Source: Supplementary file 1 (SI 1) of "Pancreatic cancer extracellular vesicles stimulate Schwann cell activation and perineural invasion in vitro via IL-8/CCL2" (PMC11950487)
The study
The authors collect extracellular vesicles (EVs) released into serum-free medium by two human cell lines, PANC-1 (pancreatic ductal carcinoma) and hTERT-HPNE (non-cancerous pancreatic duct epithelium), and test what these EVs do to Schwann-like cells and to cancer cell invasion in nerve-matrix hydrogels.

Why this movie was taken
It is one of six recordings (SI 1-6) cited for NanoSight NS300 nanoparticle tracking, used to measure EV particle size and concentration. EVs were isolated by ultracentrifugation, 100-kDa filtration or an ExoQuick Ultra kit. Neither the caption nor the frames say which cell line or isolation method this file shows. No cells are filmed: a diluted EV sample is pushed through the viewing chamber by continuous syringe flow. The image is a single grey-scale panel; particles are seen by the light they scatter, and no fluorescent label is mentioned. Reads lasted 30-60 s; the exact duration of this one, the frame interval and the scale are not given. Many frames are repeats (about 500 distinct of 1498).

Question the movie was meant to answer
How many particles are in the sample, and how do they move and differ from one another as they cross the field?

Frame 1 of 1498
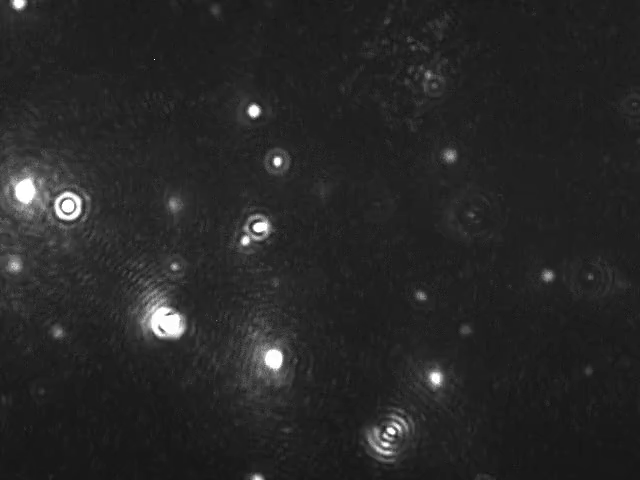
The particles here are thought to be extracellular vesicles: membrane-bound packets of protein, lipid and RNA that pancreatic duct cells shed into their medium. Cells generally make them in two ways, by fusing multivesicular endosomes with the plasma membrane (exosomes, roughly 30-150 nm) or by budding directly from the surface (often larger). In the wider study, vesicles from PANC-1 or HPNE cells are candidate messengers to Schwann-like cells; this file does not say which line supplied them. Outside the cell they have no motility. Water molecules jostle each one, smaller particles diffusing faster, while the syringe flow carries all of them along. Tracking will separate the jitter from the drift to estimate hydrodynamic size, and count particles for concentration.

At the start the suspension is dilute and mixed: roughly two dozen particles are discernible, mostly well separated, from faint points to a few intense scatterers. Scattering climbs steeply with size, so the brightest are probably large vesicles or aggregates, although depth and illumination also matter, and the rings are diffraction from out-of-focus particles, not membranes. One close pair could be attached or merely overlapping. Without a label, protein aggregates or other co-isolated particles cannot be distinguished from vesicles, and one frame cannot show motion.

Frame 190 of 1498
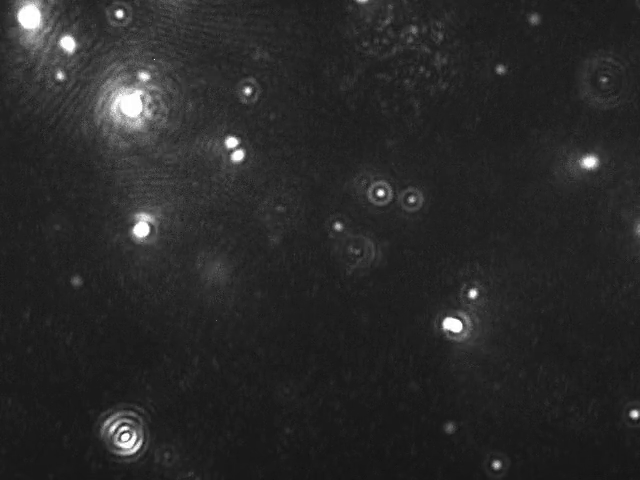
The syringe flow carries the particles across the field in one shared direction, replacing nearly everyone seen at the start. Roughly two dozen are still discernible, so new arrivals balance departures with no obvious concentration change. The strongly ringed particle remains in view, advancing less than half as fast as several neighbours. That spread probably reflects depth: laminar flow is slower near the chamber walls, so drift speed alone says little about size.

Diffusion shows in the small sideways wandering and changing separations between neighbours. The close pair noted earlier shifts its relative position and then moves apart, favouring chance overlap over attachment. Another two particles draw closer together by the end, while a two-lobed scatterer stays joined as it travels, making it a better candidate for a stuck doublet. A very intense scatterer crosses the field, probably a large vesicle or aggregate; its glare could hide small vesicles nearby and bias the count against them.

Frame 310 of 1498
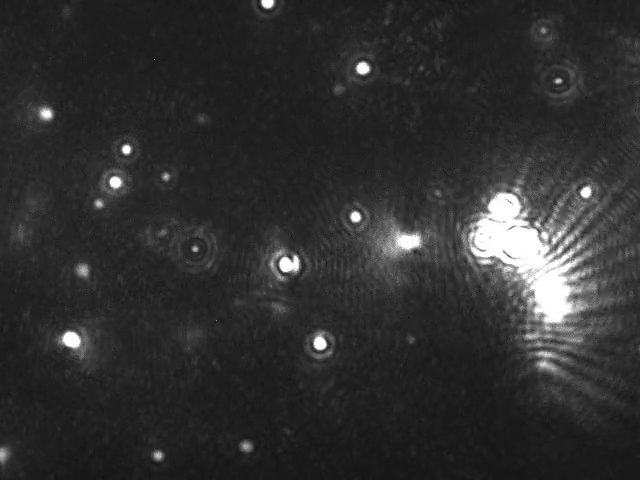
The flow now brings in a run of very intense scatterers, probably large vesicles, aggregates or co-isolated debris, though total numbers do not clearly rise. Three meet in one dazzling group with a fourth beside it, but they arrived separately and at unequal speeds, the faster ones catching the slower. That favours overlap of particles at different depths over true clumping; whether any have stuck cannot yet be told. Because small particles scatter so weakly, a few large ones can mask many vesicles here and merge or break their tracks.

The pair that had drawn close has moved apart again, so it too was a chance encounter. By contrast, the two-lobed scatterer and a second like it cross together as units while their lobes change orientation, consistent with tumbling stuck doublets. Tracking would size each from the drag on the whole. The slow ringed particle has left the field.

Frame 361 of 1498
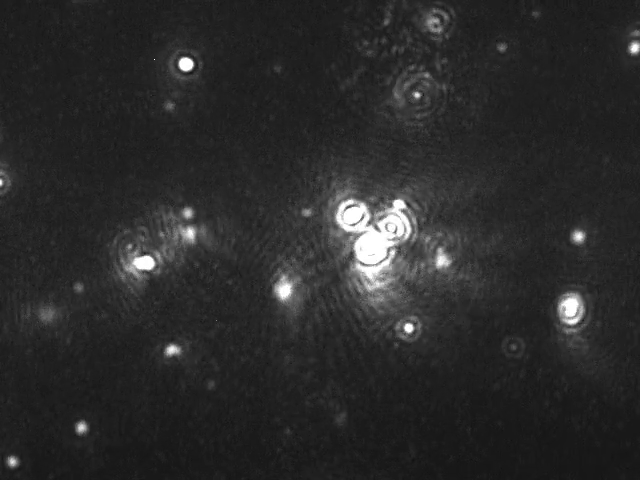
The three dazzling scatterers are not one rigid clump: they appear as two, then nearly one, then open into three distinct ringed images as the flow carries them along. Glare hides who is who while they overlap, but such rearrangement supports the earlier reading of particles at different depths, and brief contact can't be excluded. The fourth scatterer drifts about twice as fast, passes beneath them and pulls ahead, so it was never attached. A weaker particle likewise catches up from behind.

The first two-lobed scatterer stays paired while its lobes turn, further supporting a tumbling doublet. The intense particle ahead of the group flares and then fades, perhaps an irregular aggregate presenting different faces to the laser, or one changing depth. As the glare eases, a modest particle becomes visible below the group, having probably been masked before. Roughly two dozen particles remain, so the sample is still dilute, but its local count depends on these overlaps.

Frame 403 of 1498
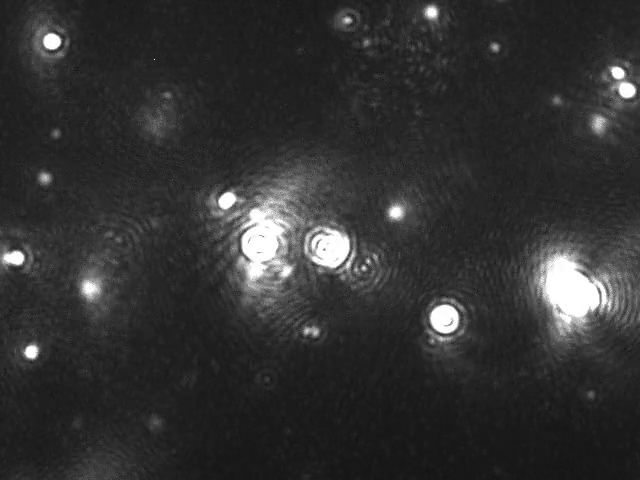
The trio is now coming apart, showing that its members were not one aggregate. Of the two brightest, the leading one drifts nearly twice as fast as its neighbour and opens a clear gap. The third fades and reappears alongside, so its identity is less certain. Two weaker particles, one above and one below, overtake the slower bright scatterer and draw level with the faster. Crowding here probably came from flow layers superimposed in the same view, although brief contact remains possible.

Another very intense, irregular scatterer follows from upstream, probably an aggregate, debris or overlapping particles; its glare again threatens the count of small vesicles.

The doublet reading needs caution: downstream, one particle changes from a bright spot to two dim lobes and back, and one below the trio also becomes two-lobed. Tumbling pairs could do this, but so could changes in depth that alter a single particle's diffraction image.

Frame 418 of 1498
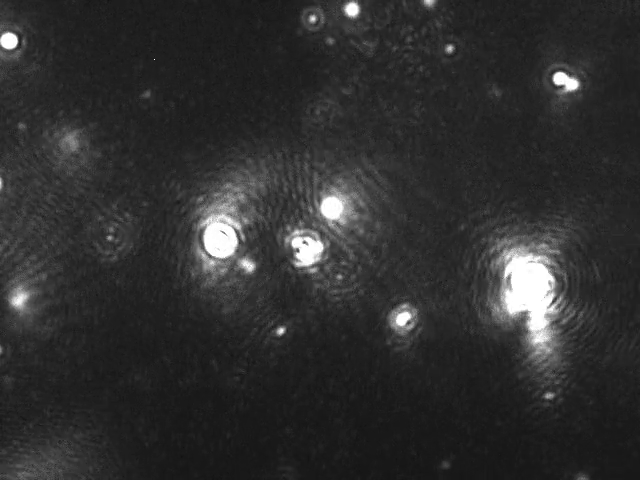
The very intense irregular scatterer travels on as one body while throwing out fans of light that keep changing direction: up and down, then mainly down, then up and down again. A small, nearly round vesicle should not do this, so the particle is probably a large, uneven aggregate or piece of debris tumbling in the flow, which makes chance overlap a less likely explanation. Its fans wash over nearby fluid, where weak vesicles could be missed.

Upstream, a bright pair stays together while its axis and apparent spacing change, as expected of a tumbling doublet, though this is not proof of attachment. The two-lobed particle below the former trio becomes a single spot, supporting caution about lobes.

The trio's two brightest members keep separating, while a faster particle from behind nearly catches the slower one. The bright particle above the leader disappears well inside the field, probably by leaving the illuminated or focal depth, which would cut its track short.

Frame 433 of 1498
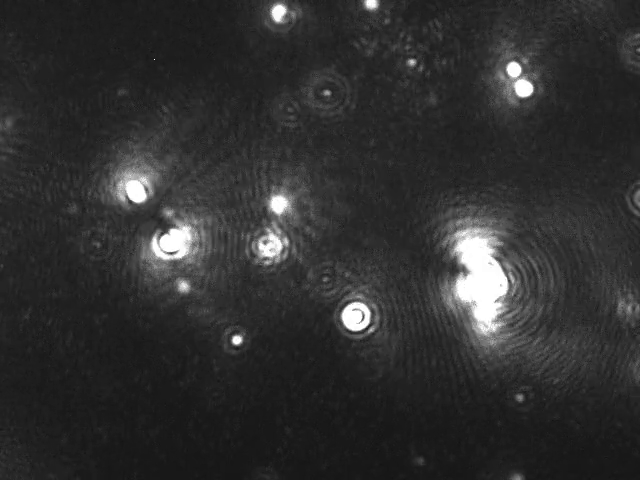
The vesicle suspension shows here that a particle can fade without leaving. The bright scatterer I said had vanished above the trio's leader shines again, disappears, returns as a small spot, dims and brightens, all along one line and in step with its neighbours. It is probably the same irregular particle tumbling and glinting at certain angles, rather than one leaving the lit or focal depth as I suggested. Tracking could break it into short tracks.

The very intense scatterer also keeps tumbling: its fans swing repeatedly yet it drifts about as fast as much dimmer particles, as expected when flow, not size, sets the drift.

The upstream pair opens into two spots with a dark gap. This weakens the case for a tight doublet of small vesicles, though a long or linked particle remains possible. The particle below the former trio turns two-lobed again, then round, so tumbling and focus both stay open. Behind the leader, the faster particle draws nearly level with the slow ringed one.

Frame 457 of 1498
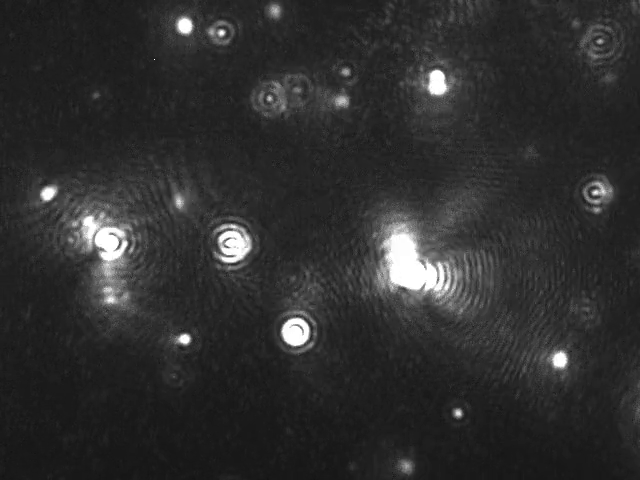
The upstream pair turns like one long body. Its two lobes travel together as their gap narrows, the axis swings upright, and they end almost fused. This restores some weight to the linked-doublet or elongated-particle reading that I had weakened, although two particles crossing at different depths could look similar for a while.

The trio's leader, until now mostly round and ringed, flares strongly and casts light in changing directions, much like the very intense irregular scatterer, which is still tumbling downstream. The leader may therefore be an uneven aggregate too, but weaker particles beside it could be adding to the pattern. The intermittent scatterer ahead fades and returns again along the same path, which fits glinting.

The faster particle passes the slow ringed one, covering over twice the distance, and is nearly lost in the leader's glare. Their brief alignment was thus not attachment. New arrivals keep the population broadly steady, but flickering and glare still threaten continuous tracks.

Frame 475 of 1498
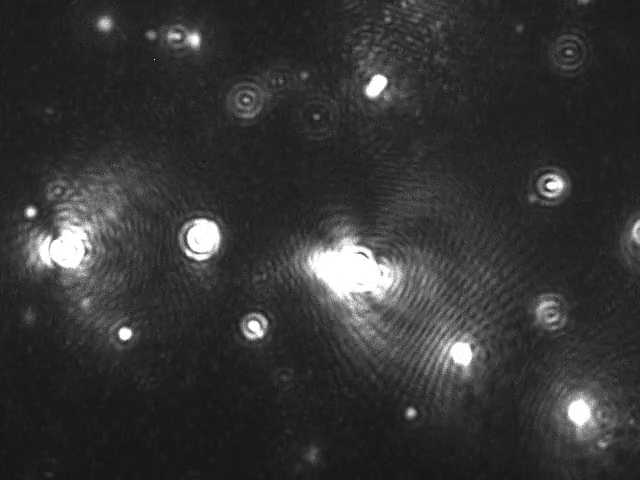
The upstream pair keeps behaving as one body: its lobes drift together while the axis turns repeatedly, and they end as a short, slanted rod. Their separation and relative brightness still change, but such long companionship through so many orientations strengthens the linked-doublet or elongated-particle reading. The very intense scatterer also travels on, throwing its fans in new directions; a ringed outline at its trailing side could be a second particle moving with it.

The slow ringed scatterer now flares and briefly loses its rings, so it too may be uneven, although changing depth could contribute. The glinting scatterer ahead of the leader flashes again and leaves the field, while a weaker particle emerges ahead of the leader's glare, evidently masked rather than lost.

Bright newcomers arrive from upstream. One particle covers over three times the distance of the slow ringed one, again pointing to flow layers rather than size as what sets drift.

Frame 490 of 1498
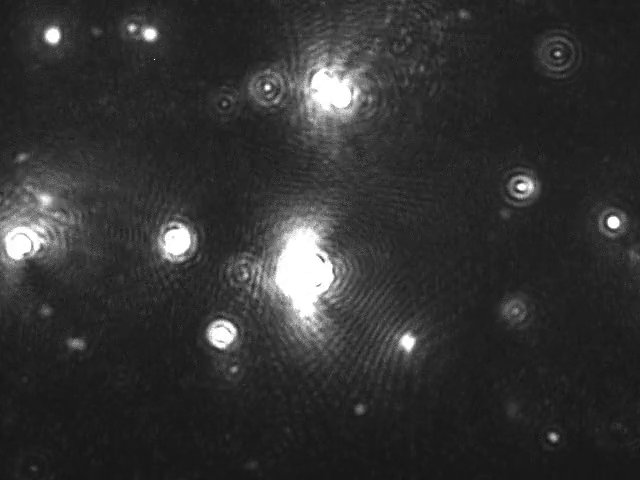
The upstream pair behaves as two bodies held together loosely or at a fixed distance. The slanted rod turns upright, then swings over and opens into two round spots with a clear dark gap, before both flare into one glare. They have kept company and drifted alike throughout, so a doublet turning toward and away from the viewer still fits best, though close neighbours in one flow layer aren't excluded.

The very intense scatterer keeps throwing fans in new directions, and the ringed outline at its trailing side travels with it. It is probably part of the same uneven aggregate, or a close companion. It gains on a faint ringed particle ahead, which its glare may soon hide.

Other particles flicker too. One below the slow ringed scatterer switches repeatedly between a compact spot and a broad bright disc, suggesting tumbling, while a bright newcomer fades to almost nothing without leaving. Drift differs about fivefold between the slowest ringed particle and the fastest neighbours, again pointing to flow layers.

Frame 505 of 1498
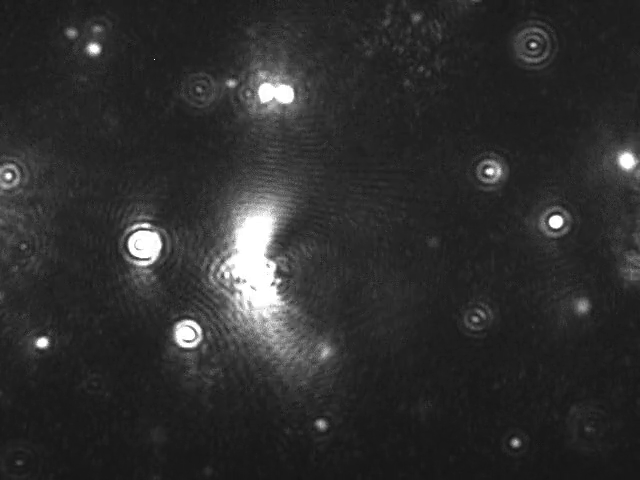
The flow separates chance neighbours here while the long-lived upstream pair stays together, which helps tell passing particles from linked ones. In the leading corner of the field, a brighter particle approaches a dimmer companion, merges with it optically and comes out ahead, so those two were probably crossing at different depths.

The upstream pair instead closes almost to one spot, turns crosswise, flares and reopens as two similar bright spots still touching. Shared drift through yet another set of orientations again favours a linked doublet or elongated particle.

The very intense scatterer changes within a few frames from a four-armed burst to a slanted mass and then a long curved fan with a mottled lower part, as expected of a large, uneven aggregate tumbling. Its glare now largely hides the faint ringed particle ahead and dims one closing from behind. By contrast, the trio's leader leaves the field, and a modest ringed particle beside it becomes clear. The apparent count therefore depends on which vesicles are masked.

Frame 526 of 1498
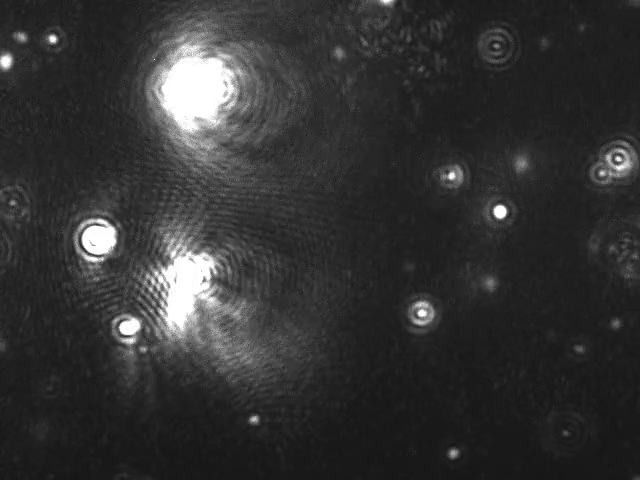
The upstream pair now looks like part of a larger, uneven aggregate rather than a simple doublet of small vesicles, as I had favoured. It brightens and dims repeatedly, appears as two spots with a ringed body alongside, closes into one oval, and then reopens with a different axis. It finally erupts into a glare rivalling that of the very intense scatterer. Such a sudden flare suggests a rough surface or a long face briefly catching the laser, although several bodies scattering together could do the same. The faint ringed particle and small spot just ahead of it are lost in this glare.

The very intense scatterer still tumbles and drifts at a similar pace. Elsewhere a dim, two-lobed particle becomes a bright, round, ringed one, while a bright newcomer flickers and fades. Two ringed particles enter side by side; their overlapping rings cannot yet show attachment. With two large glares present, small vesicles are especially likely to be undercounted.

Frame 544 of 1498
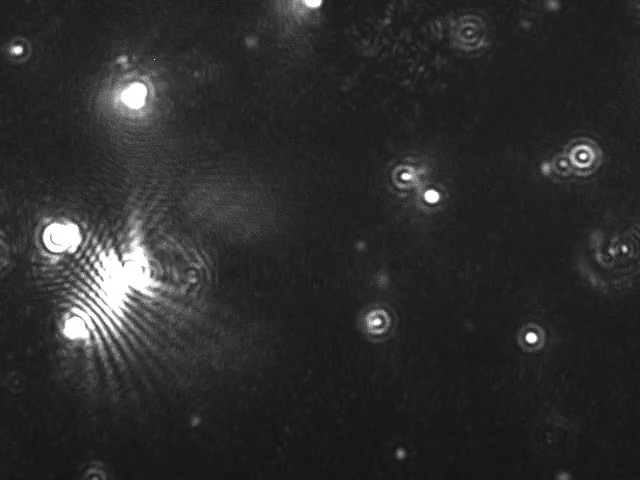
The former upstream pair keeps tumbling as an uneven aggregate: it flares, shrinks to a compact core, and repeats this twice more while drifting steadily. Whenever its glare collapses, a small spot and a ringed particle reappear beside it. These were probably the ones hidden earlier, direct evidence that masking rather than loss was lowering the count.

The very intense scatterer keeps swinging its fans, but a faint ringed particle now emerges behind it, hardly moving as the scatterer travels on. I had thought the ringed outline on its trailing side was probably part of the aggregate; if this is that outline, or the faint particle it was overtaking, then neither was attached.

The two ringed newcomers drift together with nearly constant spacing, so a link is possible, but a dim spot now appears ahead of them. Elsewhere a compact bright particle gains on a slower ringed one, as expected of different flow layers. Downstream of the newcomers, one particle switches repeatedly between a dim spot and a bright ringed disc, probably by turning, while a fainter, faster one catches it and merges into its image, so for a while the two may be counted as one.

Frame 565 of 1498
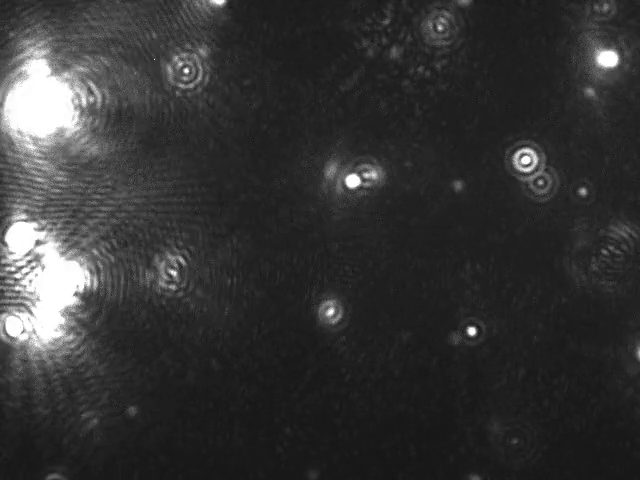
The flow sorts several close neighbours into separate travellers, ruling out attachments that looked possible. The two ringed newcomers, which I said might be linked, change order: the brighter, at first behind, slides past its dimmer partner and leads it, covering over twice the distance. They are therefore probably two bodies in different flow layers, although their turning alignment briefly resembled a rotating doublet. The dim spot ahead pulls away faster still. Likewise, the compact particle catches the slower ringed one, merges with it optically and emerges ahead.

The very intense scatterer leaves the faint ringed particle well behind, confirming they were not joined. The former upstream pair shrinks, then flares into its broadest glare, and a ringed particle at its trailing side falls behind too. Another slow ringed particle farther back fades almost to nothing and returns nearly in place, so it was dimmed rather than lost. Both aggregates are nearing the downstream edge; their departure should unmask weaker vesicles.

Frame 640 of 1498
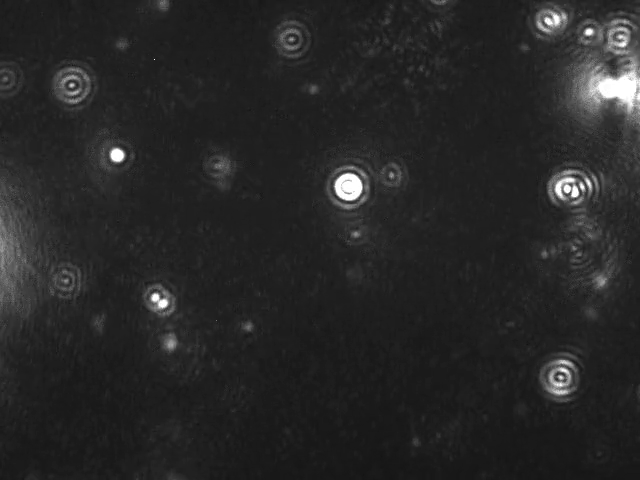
The flow has cleared both large aggregates from the field, and the lag of the slow ringed particle behind them becomes plain: it remains near the downstream side, dimmed at times by light still spilling in from outside. Departure therefore unmasks weak particles only partly. Roughly two dozen remain in view, while a new intense scatterer arrives upstream, so the risk of undercounting small vesicles will return.

The compact particle draws steadily ahead of the ringed one it passed, and the brighter of the two ringed newcomers widens its lead over its partner, strengthening the case that neither pair was attached. A dim spot also slips past that partner.

Below them, one particle flares, dims and flares again, then shows two bright lobes inside shared rings. It could be a doublet turning side-on, although focus changes or overlap could mimic this. A coarse speckled patch barely moves while others pass, so it is probably residue on the chamber window, not suspended vesicles.

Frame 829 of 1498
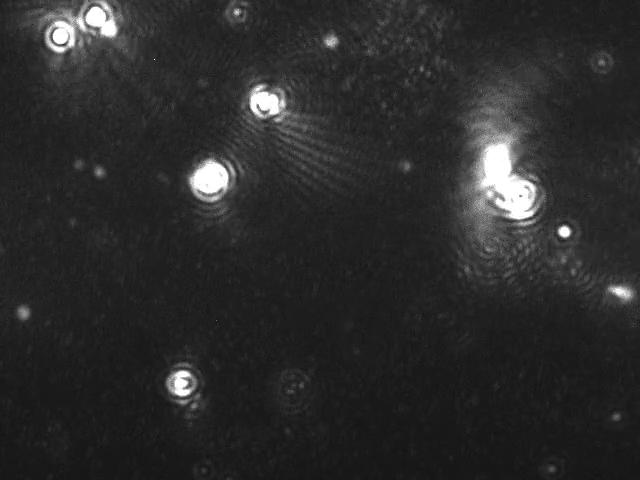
The flow gives its clearest case yet for speed being set by depth. A broad, faint ringed body with a granular centre creeps along at roughly an eighth of the pace of the most intense scatterers. Being both strongly defocused and slow, it probably sits near a chamber wall, where laminar flow drags least. The speckled patch still has not moved, supporting residue on the window.

Successive very intense scatterers, probably aggregates or debris, keep arriving; the newest overtakes a ringed particle, passing from behind it to ahead, so those two were not attached. Near the edge, what looks like one two-lobed body separates into two ringed particles, another warning about doublets. The earlier bright-lobed pair leaves still together, though its spacing and relative brightness vary.

One ringed particle drifts steadily while alternating between a saturated disc and a patterned, lobed image, probably an uneven body tumbling. Glare and interference fringes still threaten the count of weak vesicles.

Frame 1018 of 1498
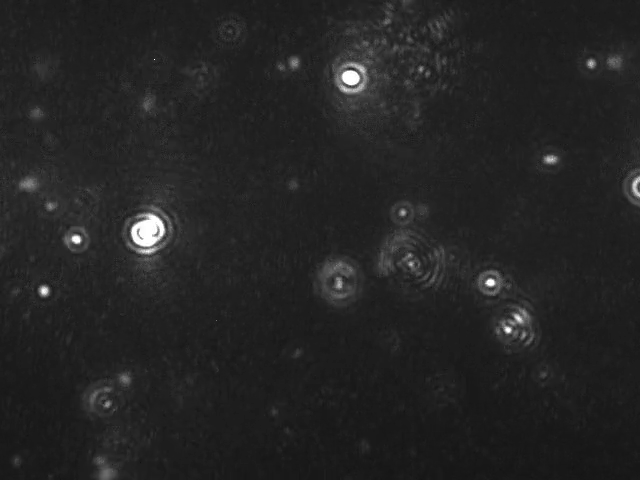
The suspension now shows more of its weak particles: thirty or so are discernible, against about two dozen before. The two bright scatterers ahead leave and no intense glare remains, so unmasking probably contributes, but a difference this small is also what chance gives when so few particles are in view. Before leaving, the upper scatterer draws level with the lower, and interference fringes cross the fluid between them.

The fan-throwing scatterer collapses to a modest spot yet races on at over twice the pace of the ringed particle it passed. Several other fast particles flare, then dim, in the same way, which fits uneven bodies tumbling. Two smaller spots also overtake that ringed particle.

Two defocused bodies cross here. A dim ringed one, drifting about three times as fast, catches the broad creeping body, merges with it into one large granular image and then emerges ahead. The broad body itself keeps almost the same slow pace throughout, so it is probably riding in slow fluid near a chamber wall rather than sticking to it. The speckled patch stays fixed while a ringed particle drifts up to it and lights it, again supporting residue. Tracking could read the merged pair as one body that suddenly slows and splits.

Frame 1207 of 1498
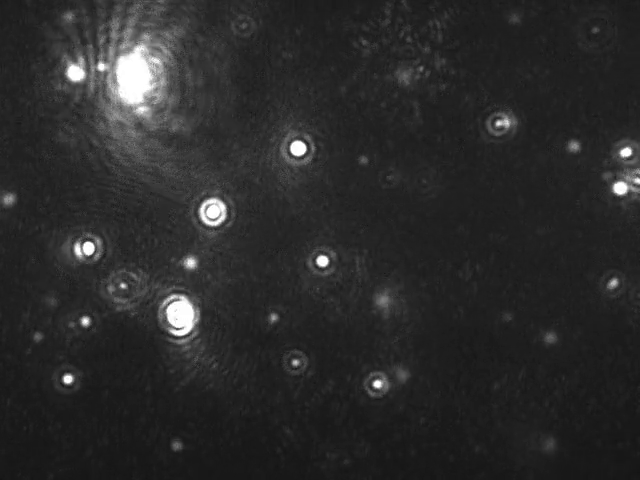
The vesicle suspension still shows thirty or more discernible particles although strong glare has returned, so unmasking alone cannot explain the count. With only some thirty particles in view, chance arrivals change the number by five or so, which is enough to account for the difference without a denser stretch of sample. Both earlier bright scatterers have left.

Two intense newcomers cross together at about twice the pace of the slow, bright lobed body below. First the leader glares; by the end it is a compact spot and its follower flares instead. That exchange suggests two uneven aggregates or debris particles turning independently. Their similar speed and visible gap favour neighbours in one flow layer over attachment, while the fringes between them are interfering scattered light, not a tether. A small spot is now just visible between them.

A compact ringed particle catches a dim ringed body, briefly forms a two-lobed image with it, then emerges ahead: another chance crossing mimicking a doublet. The broad body keeps creeping at nearly its earlier pace before it fades into faint texture, so it had not stuck to the wall while it could be followed.

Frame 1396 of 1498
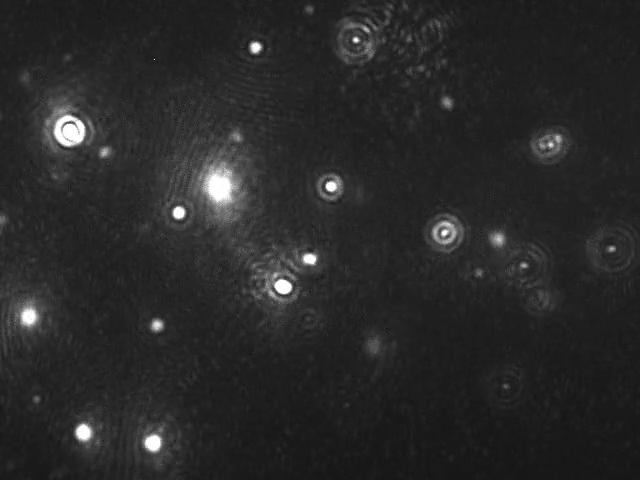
The flow replaces most of the population, yet about thirty particles remain discernible. The number stays within the range chance alone allows, so a steady supply of a dilute sample is enough to explain it. Two very intense scatterers arrive in turn and are probably uneven aggregates. The first shrinks to a compact spot and the second dims to a diffuse glow, then brightens, while both keep their pace: turning, not size change, best explains it. A modest spot likewise erupts into strong glare just after passing beneath a ringed neighbour, and a weak particle near the lower edge brightens several-fold without slowing.

The slow lobed body catches the dim ringed one ahead, and fringes fill their overlap before the lobed body leaves; another chance crossing is likely. A newer bright pair drifts together with a varying gap, so a shared flow layer suffices.

A faint ringed particle roughly doubles its speed and brightens as it nears the fixed speckled patch, while others do not speed up together. It probably moved into a faster, better-lit layer. A broad striped body, probably the creeping one seen before, stays slow and fades until glare covers it, which fits fluid close to a wall better than attachment.

